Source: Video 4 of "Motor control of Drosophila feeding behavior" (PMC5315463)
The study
The authors ask how the fly's nervous system moves the proboscis, the feeding organ on the head. They describe its muscles and motoneurons, then use Gal4 driver lines to switch small sets of neurons on or off in living adult Drosophila and film the behaviour.

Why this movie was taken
It is an activation test of one driver line from their screen, GMR18B07-Gal4. The line drives Chrimson, a channel that excites neurons under red light; repo-Gal80 blocks expression in glia. Adult flies, raised on food with all-trans retinal, were mounted on a glass coverslip and filmed in a dark room. The caption gives the order: control light (475 nm, blue), activation light (633 nm, red), then control light again. The image colour is the illumination, not a fluorescent marker. The caption mentions no sucrose stimulus. Single panel, apparently a side view with the head near the centre. Recordings were made at 25 or 50 frames/s; which one, and the playback speed, are not stated. No clock or scale bar.

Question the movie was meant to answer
Does activating these neurons with light change the position or shape of the proboscis, and if so, which parts and when relative to the light changes?

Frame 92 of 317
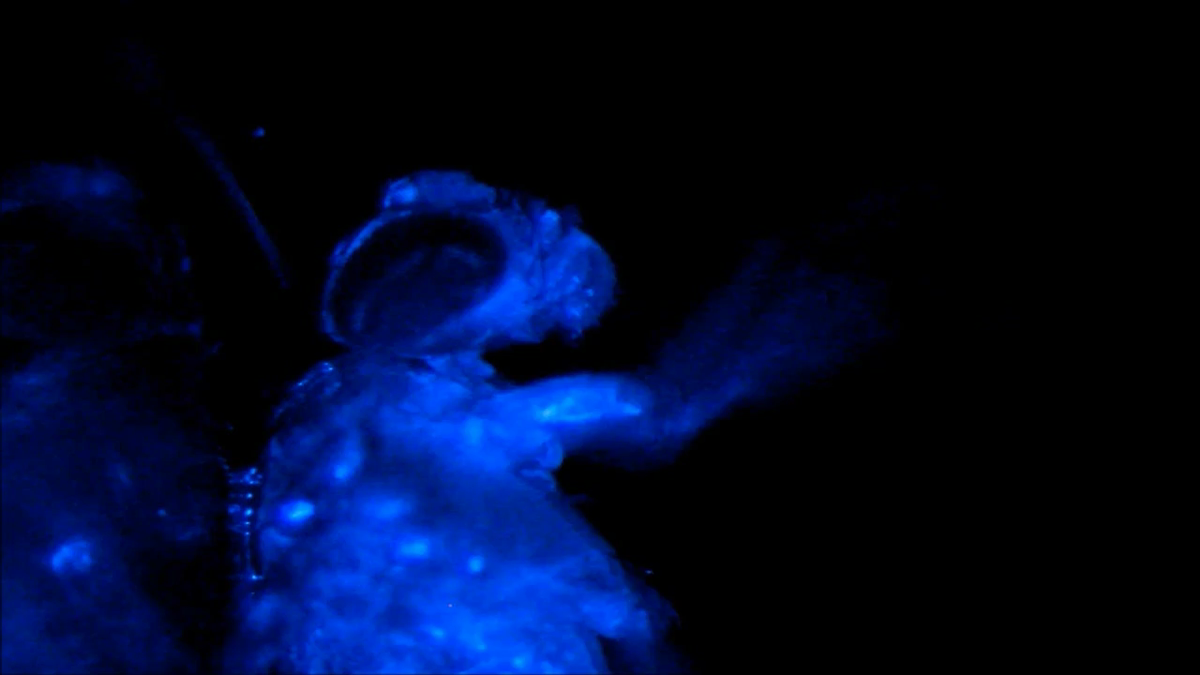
The fly's feeding organ is a jointed proboscis made of a basal rostrum, a middle haustellum and paired labella at the tip. At rest these segments lie folded beneath the head. In other work on *Drosophila*, sweet taste makes motoneurons in the subesophageal zone contract separate muscles that swing out the rostrum, unfold the haustellum, and extend and spread the labella, while antagonists fold them back. This experiment bypasses taste. In GMR18B07 neurons, red light should open Chrimson, letting in cations that depolarise the cells and make them fire. Any movement locked to that light would show which joints the neurons can command, although the background does not say whether they are motoneurons or lie upstream of them.

The fly is still under control light, which should drive Chrimson only weakly. Its back appears to lie against the glass, so the ventral side, where the foreleg projects, faces away from it. The proboscis is probably the compact, rounded mass on that side of the head, beyond the eye, with the labella at its end. No long haustellum reaches away from the head, so the organ looks folded, or nearly so. Retractor tone or passive folding could hold it there; one frame cannot separate them, but it gives the baseline posture.

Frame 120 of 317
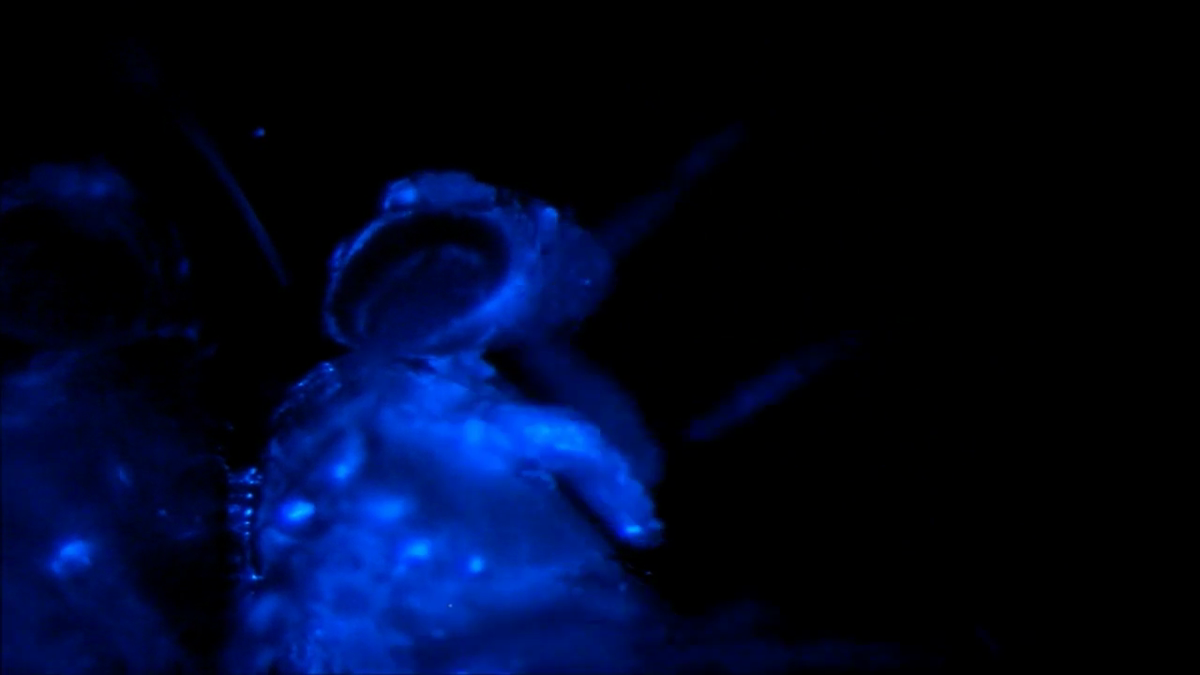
The fly is awake and waving its legs, but its proboscis stays folded. Under the same control light, the foreleg coxa swings rearward from the thorax while the segments beyond it repeatedly fold toward the head and reach outward, blurring as they move. By the end, other legs are moving too. In flies generally, leg motoneurons lie in the ventral nerve cord, whereas proboscis motoneurons lie in the brain's subesophageal zone, so one set can be active while the other holds its target still. The thrashing is probably struggling or searching by a tethered animal whose feet find no ground, though a response to the light cannot be excluded.

The rounded proboscis keeps its outline and place against the head; it dims briefly only when a leg shades or crosses it. This strengthens the baseline: neither this light nor vigorous leg movement brings visible extension here. The legs are therefore a poor readout of Chrimson activation, since they already move without red light.

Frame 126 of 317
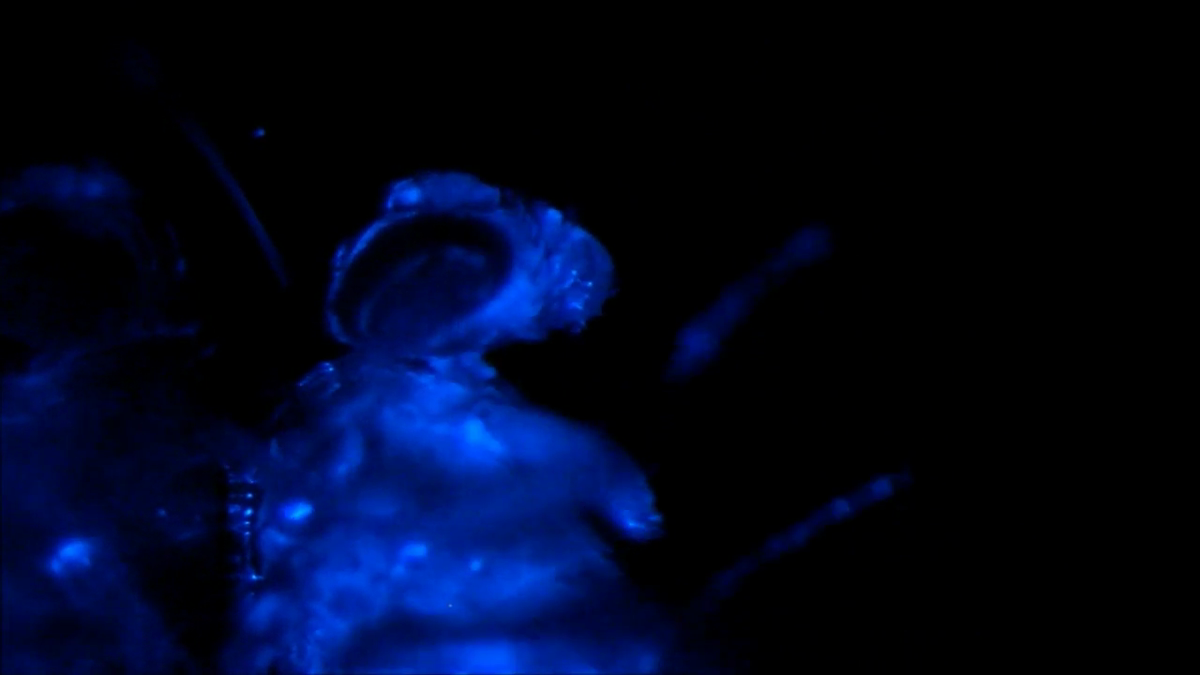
The fly keeps its proboscis folded while its legs go on cycling, still under control light, so nothing yet points to Chrimson-driven movement of the feeding organ. The foreleg segments that were shading the head swing clear at the start, and the rounded proboscis brightens because it is lit again, not because it moved: its outline and its distance from the eye then stay the same. The foreleg coxa stays angled out from the thorax, while the segments beyond it and another leg sweep through new positions, with a passing shadow dimming the thoracic flank.

Leg motor circuits are thus rhythmically or repeatedly active while proboscis output is steady, as expected if the two are controlled separately. The unobstructed view makes the folded baseline more secure, though small contractions of muscles inside the head would not show.

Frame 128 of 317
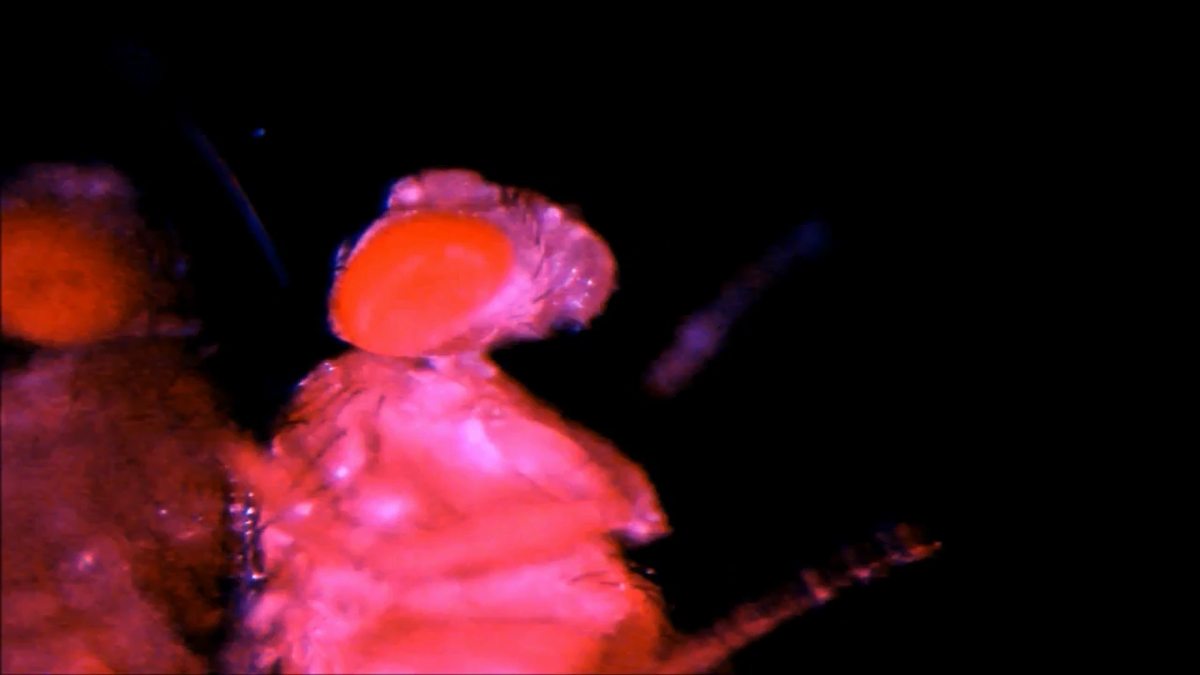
Red light has just reached the fly, so Chrimson in the GMR18B07 neurons should now be opening, but the proboscis has not visibly responded. The rounded mass beyond the eye keeps the outline and position it had one frame earlier under control light. The head is less fully lit by red than the thorax, so the light probably came on partway through this exposure and has acted for less than a full frame.

A lag is expected. In other work, channels like Chrimson open within milliseconds, but the neurons must still reach threshold, pass their signal on and build muscle tension before a joint swings. A still proboscis therefore does not yet count against an effect. The legs have shifted slightly, continuing their earlier movement. The control light seems to stay on beneath the red, since it still picks out the same surface detail, so the change for the fly is probably added red light rather than a loss of blue. Flies see deep red poorly, but the sudden brightening could still be a visual cue; a later movement could be a reaction to that as well as to Chrimson.

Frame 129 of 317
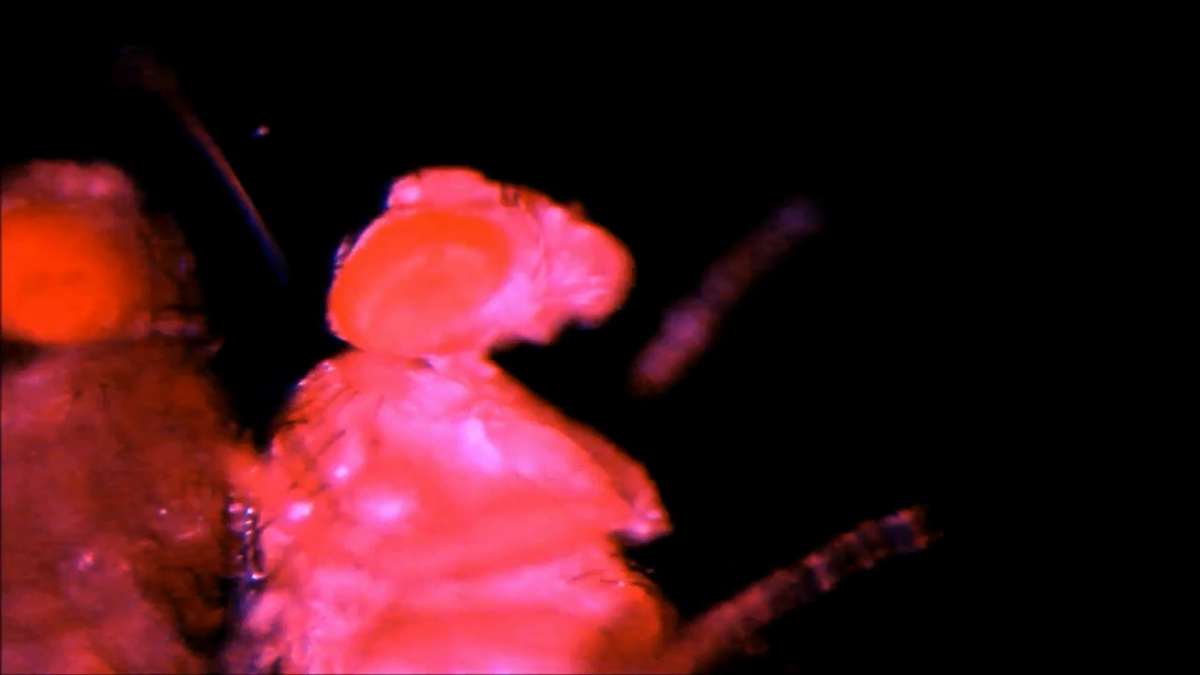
The proboscis is beginning to move outward, one frame after red light arrived, as expected if Chrimson-driven firing in GMR18B07 neurons has now reached its muscles. The rounded end pushes about a twentieth of an eye length farther from the eye, and a shallow dip now sets it off from the head on the upper side. The eye keeps its position, so the whole head has not swung. Brighter light could make a dim edge look wider, but the shift also appears in the part of the image lit by the unchanged control light, so an early movement is likely.

The rostrum has probably begun to swing out, carrying the still-folded distal segments; no long haustellum or spread labella are visible. Some frames of the recording repeat and its speed is unknown, so the lag cannot be given in milliseconds. A quick start would fit a short path to muscle. In other work this driver line labels several proboscis motoneurons, including those of muscle 9, which protracts the rostrum (PMC7316511), so direct motoneuron drive is plausible, although the movie cannot show it. The legs shift only slightly. The dim second fly beside it, behind the glass, is probably this fly's own reflection, and its proboscis lies out of view.

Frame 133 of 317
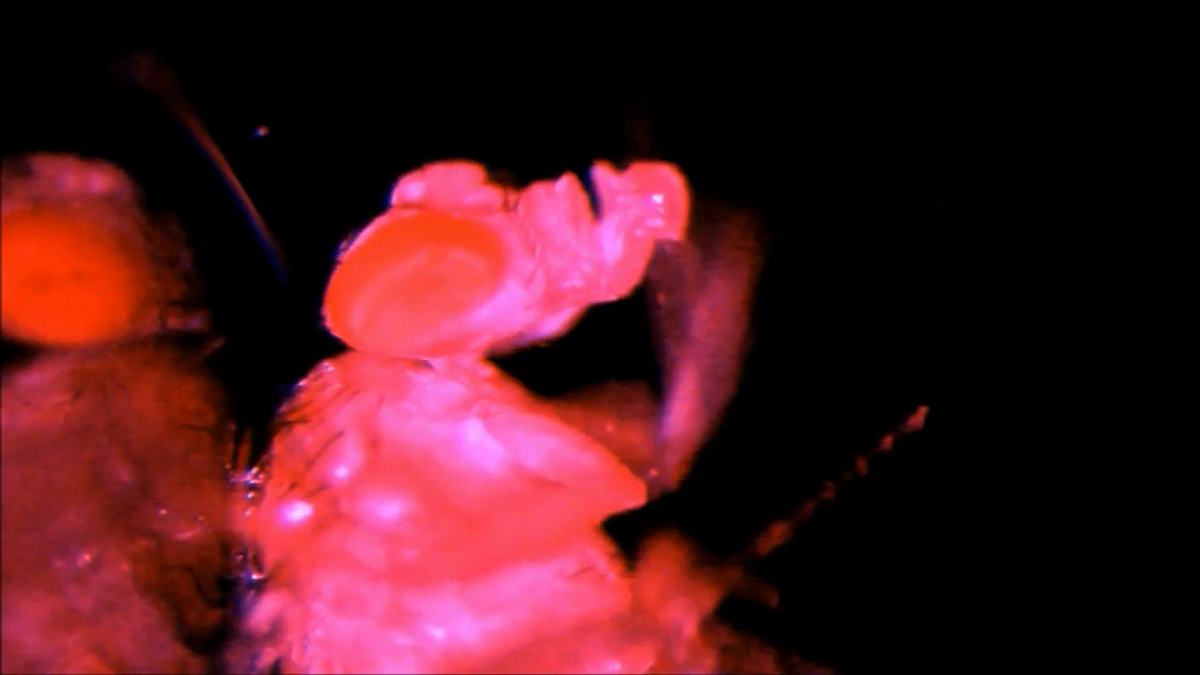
The fly swings its rostrum out under red light, confirming the movement suspected at onset and supporting Chrimson-driven output from GMR18B07 neurons to proboscis muscles. The organ first lengthens away from the eye, by about a third of an eye length within two image changes, and the notch beneath it straightens into a slanting edge, as if the rostrum were being drawn from under the head. Then a deep cleft opens on the antennal side, leaving the distal part hooked that way.

That hook is probably the haustellum with the labella at its end, still bent on the rostrum or just starting to unfold; in other work the resting haustellum lies folded up against the rostrum (PMC7316511), so a rostrum swung out alone would carry it in this posture. Rostrum protraction therefore clearly leads, and full extension has not occurred. The head tilts only slightly, too little to explain the change. The foreleg reaches the tip only after the swing is under way, so it did not start it, though contact might now bend the tip. A reaction to the light change remains possible.

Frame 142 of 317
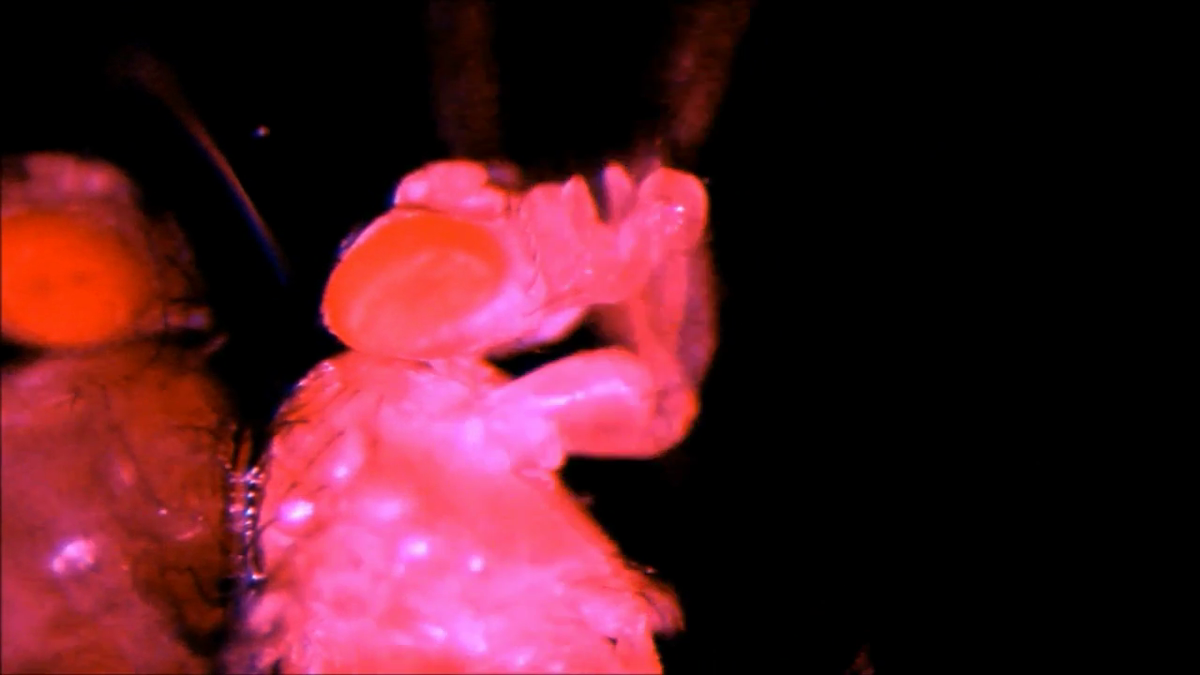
The fly holds its rostrum out as red light continues, and the distal proboscis creeps slightly farther from the eye without straightening. Sustained Chrimson current probably keeps GMR18B07 neurons firing, so rostrum protractors stay contracted after the quick initial swing. The tip still hooks toward the antennae, and the gap beside it widens to show a small finger-like lobe, perhaps a maxillary palp, which sits on the rostrum. Part of the cleft I described earlier may therefore be the space beside a palp rather than a joint opening. The haustellum has probably unfolded only a little, and spread labella are not evident, which would fit drive mainly to the rostrum, although this is still early in the stimulus.

The foreleg folds, shifts along the proboscis and then swings forward, with leg segments reaching past the head. The proboscis keeps its posture as the leg moves, so the leg is unlikely to be propping it out, though contact could contribute to the final small shift.

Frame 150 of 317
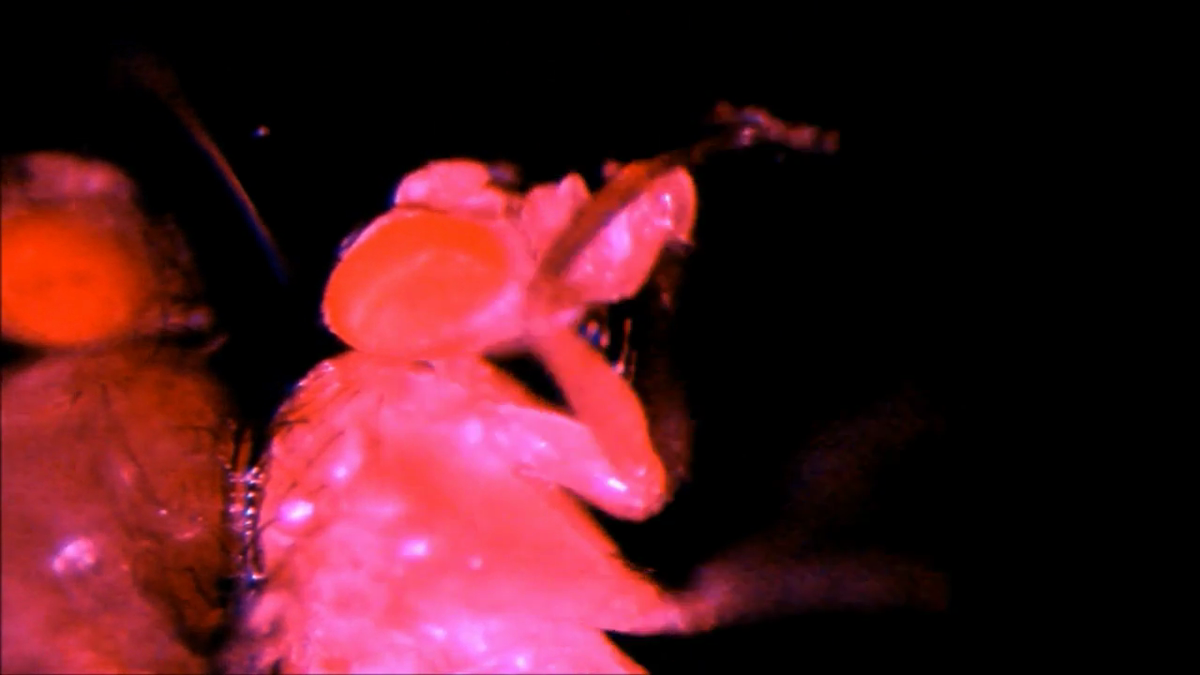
The fly keeps its rostrum swung out while its legs go through another vigorous cycle, so the proboscis output looks sustained rather than a single twitch at light onset. Until the last step, the hooked distal part and the small lobes beside it hold nearly the same posture as leg segments blur past. This fits continued firing in GMR18B07 neurons under constant Chrimson drive, keeping the protractors contracted, but passive holding after the swing is not excluded.

The foreleg then changes abruptly: its coxa swings rearward, the femur folds back toward the head, and the tibia crosses the proboscis with the tarsus beyond it. The tip sits slightly nearer the head, perhaps pushed by the leg, though a small muscle change is possible; the tibia hides the joints. With the other leg segments clear of its underside, the proboscis still stands out, which weakens the idea that a leg props it. The haustellum has not visibly straightened, nor have the labella visibly spread.

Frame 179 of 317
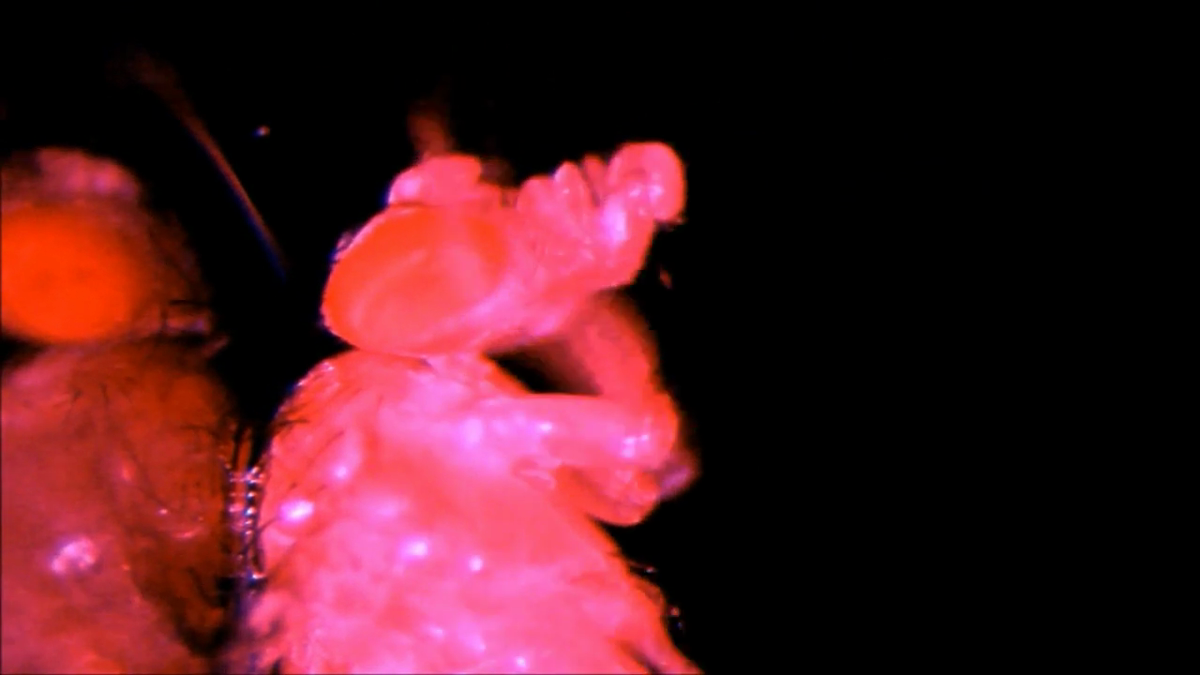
The fly still holds its rostrum out under red light, and the swing has now outlasted several leg cycles, as expected if GMR18B07 neurons keep driving the protractors. The proboscis stands out with its underside clear while the tibia slides back toward the eye, so that leg is not holding it up.

Once the tibia leaves, finger-like lobes stand along the antennal side, probably the paired maxillary palps, which strengthens the palp reading. Beyond them a short neck, probably the haustellum, ends in a rounded tip, probably closed labella. The whole protracted organ then tilts toward the antennae: palps and tip move the same way, the tip slightly more, as expected if the rostrum turns about its joint with the head, which itself barely moves. Stronger protractor tension could do this, though leg segments pass beneath and could be nudging it. The gap beside the tip partly fills, probably because the second palp comes into view, so flexion of the haustellum need not be involved.

Neither a straightened haustellum nor spread labella appears, so sustained activation still seems to move mainly the rostrum. Only the return to control light can test whether the posture depends on red light.

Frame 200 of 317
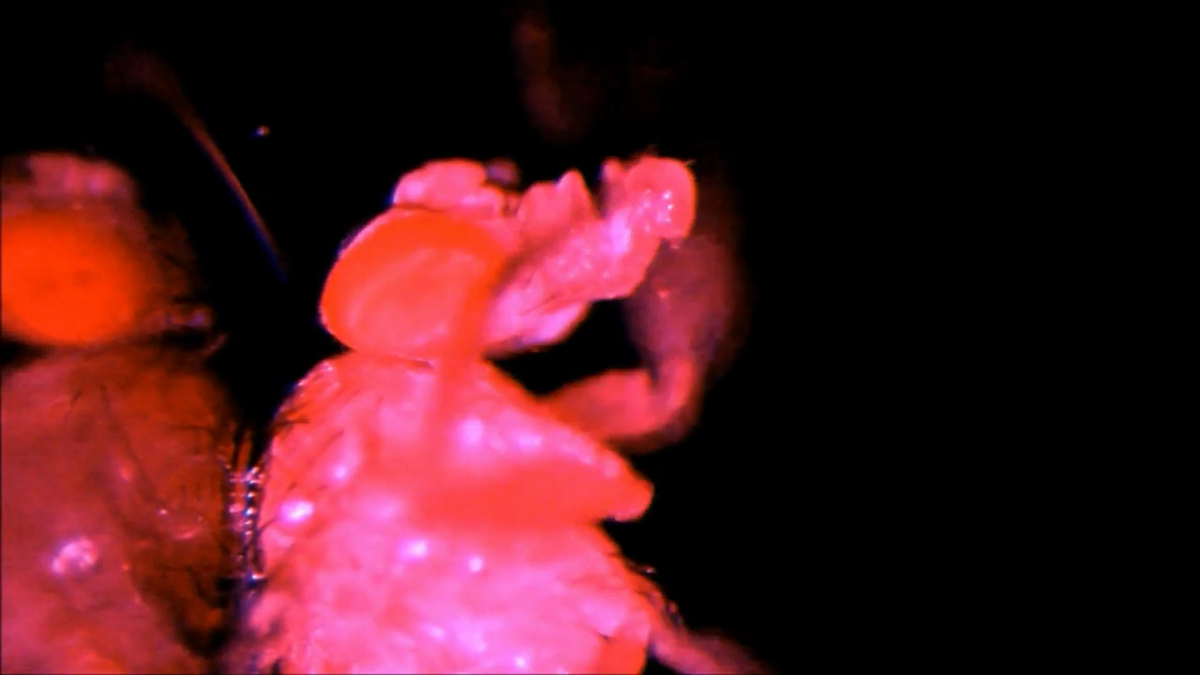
The fly keeps its rostrum protracted under continuing red light, still consistent with sustained GMR18B07 drive to the protractors. Superimposed on that hold, the whole protracted organ rocks on the head: it tilts toward the antennae, swings back, tilts again and swings back once more, the tip travelling roughly a sixth of an eye length. The tilt in the previous interval was therefore the start of a reversible rocking rather than a progressive change. The palps, which sit on the rostrum, travel with the tip, so the movement is mainly at the rostrum joint and the haustellum need not be flexing.

Legs probably contribute, because segments beat beneath and against the organ through much of the rocking. They are not the whole explanation: in one clear moment, with the leg folded away from the underside, the organ is still tilted fully toward the antennae. Fluctuating protractor tension, perhaps against the rostrum retractors, is a possible cause. At the end, the near foreleg's coxa swings rearward and its distal segments cross the eye, leaving the rostrum's underside mostly exposed. The rostrum does not fall back, which further weakens the idea of leg support, although another leg segment passes close to the tip. The haustellum stays bent and the labella do not visibly spread.

